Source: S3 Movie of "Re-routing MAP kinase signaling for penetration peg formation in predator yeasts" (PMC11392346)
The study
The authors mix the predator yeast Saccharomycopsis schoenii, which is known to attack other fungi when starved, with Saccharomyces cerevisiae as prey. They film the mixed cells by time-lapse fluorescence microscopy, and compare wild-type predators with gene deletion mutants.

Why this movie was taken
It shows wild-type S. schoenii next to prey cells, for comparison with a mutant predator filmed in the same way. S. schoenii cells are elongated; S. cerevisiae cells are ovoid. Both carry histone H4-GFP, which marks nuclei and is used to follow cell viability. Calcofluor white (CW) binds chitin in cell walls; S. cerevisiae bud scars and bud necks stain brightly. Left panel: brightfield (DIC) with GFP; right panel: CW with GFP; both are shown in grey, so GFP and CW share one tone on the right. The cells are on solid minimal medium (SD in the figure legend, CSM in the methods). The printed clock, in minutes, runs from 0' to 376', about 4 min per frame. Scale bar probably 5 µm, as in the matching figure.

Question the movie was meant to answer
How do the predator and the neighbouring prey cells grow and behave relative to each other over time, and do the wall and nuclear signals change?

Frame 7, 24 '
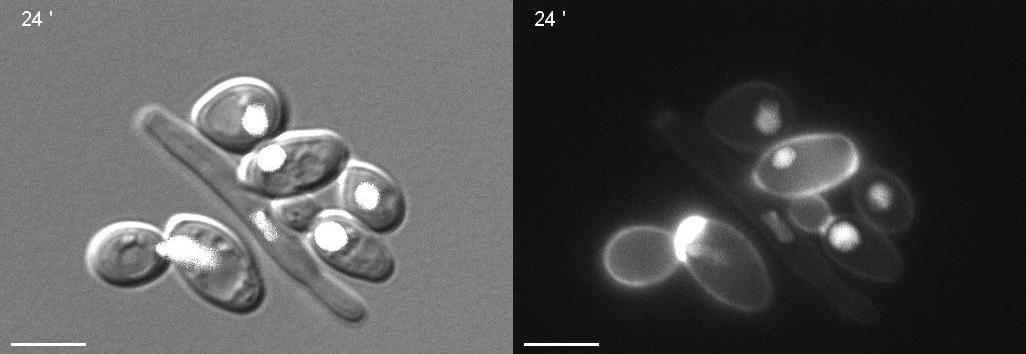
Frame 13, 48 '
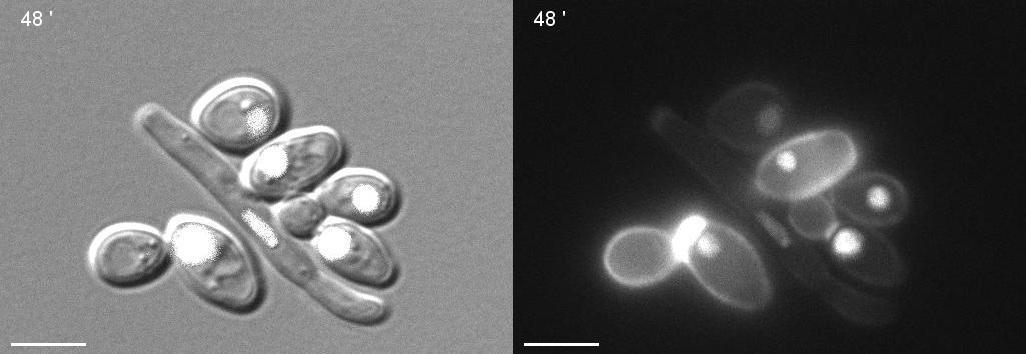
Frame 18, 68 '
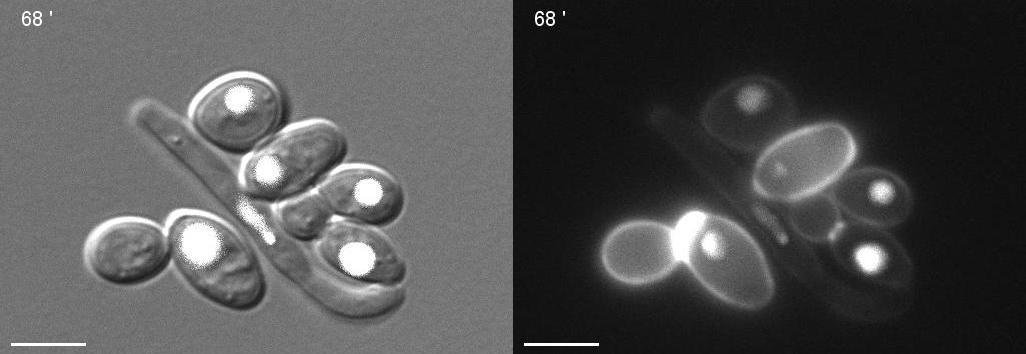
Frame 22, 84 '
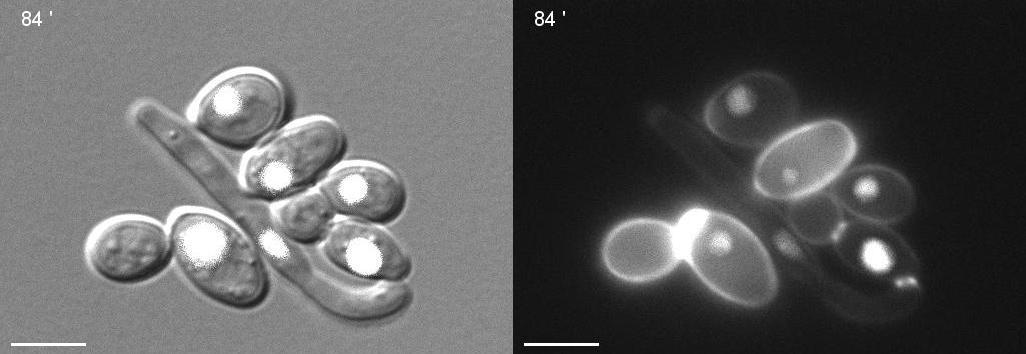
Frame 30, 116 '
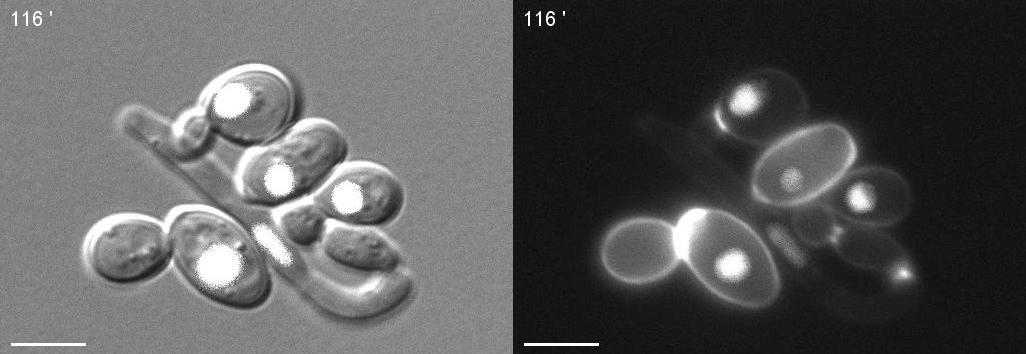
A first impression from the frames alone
Local chitin signal comes before prey death, intensifies at the moment of nuclear collapse, and never disperses. Seen: a calcofluor spot is faint at 72' and clear from 76', while the prey's H4-GFP is still compact and bright. By 96' the prey nucleus has broken up and the spot is much stronger. It stays at the corpse to the end. This gives a time-resolved order of contact, local chitin, then loss of viability, with a lead of about 12-16 min. Inference: the spot is a penetration structure or a prey repair deposit. The movie cannot tell whose chitin it is, but its growth during killing makes passive exposure of old prey chitin less likely as the only source.

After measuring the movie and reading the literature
Predator yeast's chitin peg usually precedes prey death
In this movie a chitin-dye spot appears where the predator yeast touches its prey 12-16 minutes before the prey nucleus starts to fade, and the source paper already marks this same spot as the predator's penetration peg, although this order was visible in only 5 of the 8 prey deaths I could examine.

First, what speaks against a wide claim. Across three wild-type movies I could examine eight prey deaths. The chitin-dye spot came before the loss of the prey nucleus in five. In one mother cell in S2 it became distinct only after the nucleus had gone; in a nearby daughter cell both changes were first seen together; and in a cell at the edge of S1 no spot was seen. A peg outside the focal plane, or hidden by a bright neighbour, would explain these, but that is untested. The order is therefore common in this sample, not proved to be a rule. Tests that would settle origin and cause, such as tagged chitin synthases and a membrane dye, cannot be run on these files.

For the attack in question the first reader's observation holds. The predator's tip curls round the prey. A spot is just above its surroundings at 72', clear at 76', and the prey nucleus stays bright until 84'. It starts to collapse between 84' and 88' and is gone by 96'. The lead is 12-16 min and the whole event 24 min. The prey's bud neck stays constant over these frames, which argues against focus or display changes. The spot is still on the corpse at 376', although its brightness varies with focus.

Four more attacks in S1 and S2 show the same order, with 8-12 min to the first nuclear drop; two of those lags are uncertain because of poor focus or a noisy trace. In the two mutant movies I saw no spot followed by killing in the frames sampled. Bright patches do occur beside live prey there, mostly prey bud sites, and one beside a bent predator that may be a septum. A bright patch alone is thus not evidence of attack.

The best explanation is the predator's penetration peg. The first reader left the owner of the chitin open. The paper largely answers it: pegs standing free of prey stain with calcofluor and a chitin-binding lectin, and wild type can form them without prey. A minor prey contribution is not excluded. Cause of death is inferred from mutants that lack both pegs and killing.

None of the main finding is new. Figure 4A shows this movie and marks this spot at 72' as penetration peg formation. The text gives its intensification, the loss of prey nuclear signal, 16-25 min timing, 29 events and the peg's terminal fate. What remains is an unplotted trace and a few discordant deaths that the imaging may explain. The result is real for this cell, ordinary for this system, and already reported.

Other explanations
1. Prey repair chitin as main source: about 0.03; as a minor addition 0.1-0.15. For: lies at the prey wall, grows while prey lives; the spot in the S2 mother came after collapse, which fits repair poorly. Against: prey-free pegs stain the same.
2. Prey bud site or predator septum: about 0.03. For: bright spots without killing occur in Sskil1 (prey bud sites; a spot next to the bent predator in S4 panel c at 128', perhaps a septum or bud, prey nucleus still bright). So a bright CW spot near contact does not by itself mean killing. Against for S3: no bud emerges there and the paper marks a peg.
3. Unmasked old prey chitin or dye entry on death: below 0.05 for the S3 onset, which leads collapse by 12-16 min. It remains possible for the jump at 84-88' and for the spot that came after collapse in the S2 mother.
4. Artefact: below 0.01; steady bud-neck reference.

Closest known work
Nearest: PMC11392346, the source paper (opened): same movie, same spot, same order and near-same duration. Left over: only an intensity trace and the three deaths in which I did not see the spot first. PMC6508603 (opened, passages): pegs invade and kill, H4-GFP prey collapse; no chitin timing in passages read. PMC13608737 (opened, passages): review restating the chitin-rich peg. PMC12857228 (opened, passages): high-chitin prey with variable resistance; no local deposits in passages read. PMC6175896: seen in search only, not opened.

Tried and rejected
Rejected: display rescaling, GFP leakage (by eye), repeated frames, bud-scar origin for S3, a general two-step rise. My first version said the order held in all measured attacks; a further check of deaths I had left out found three that do not show it, so the claim is narrowed. Not timed: the S2 pair near 160' (no clear prey nucleus) and the S2 late mother near 308' (CW saturated, nucleus out of focus). The automatic nucleus counts in the mutant movies (S5 right panel 22 at 0' to 73 at 216', overall rising) include bright walls and, in S4, labels or debris, so they show growth in S5 only roughly and nothing reliable for S4. Cannot be run: tagged chitin synthases, membrane dye, sub-minute sampling. Three searches found no report of a localized prey chitin deposit; that is a limited search.

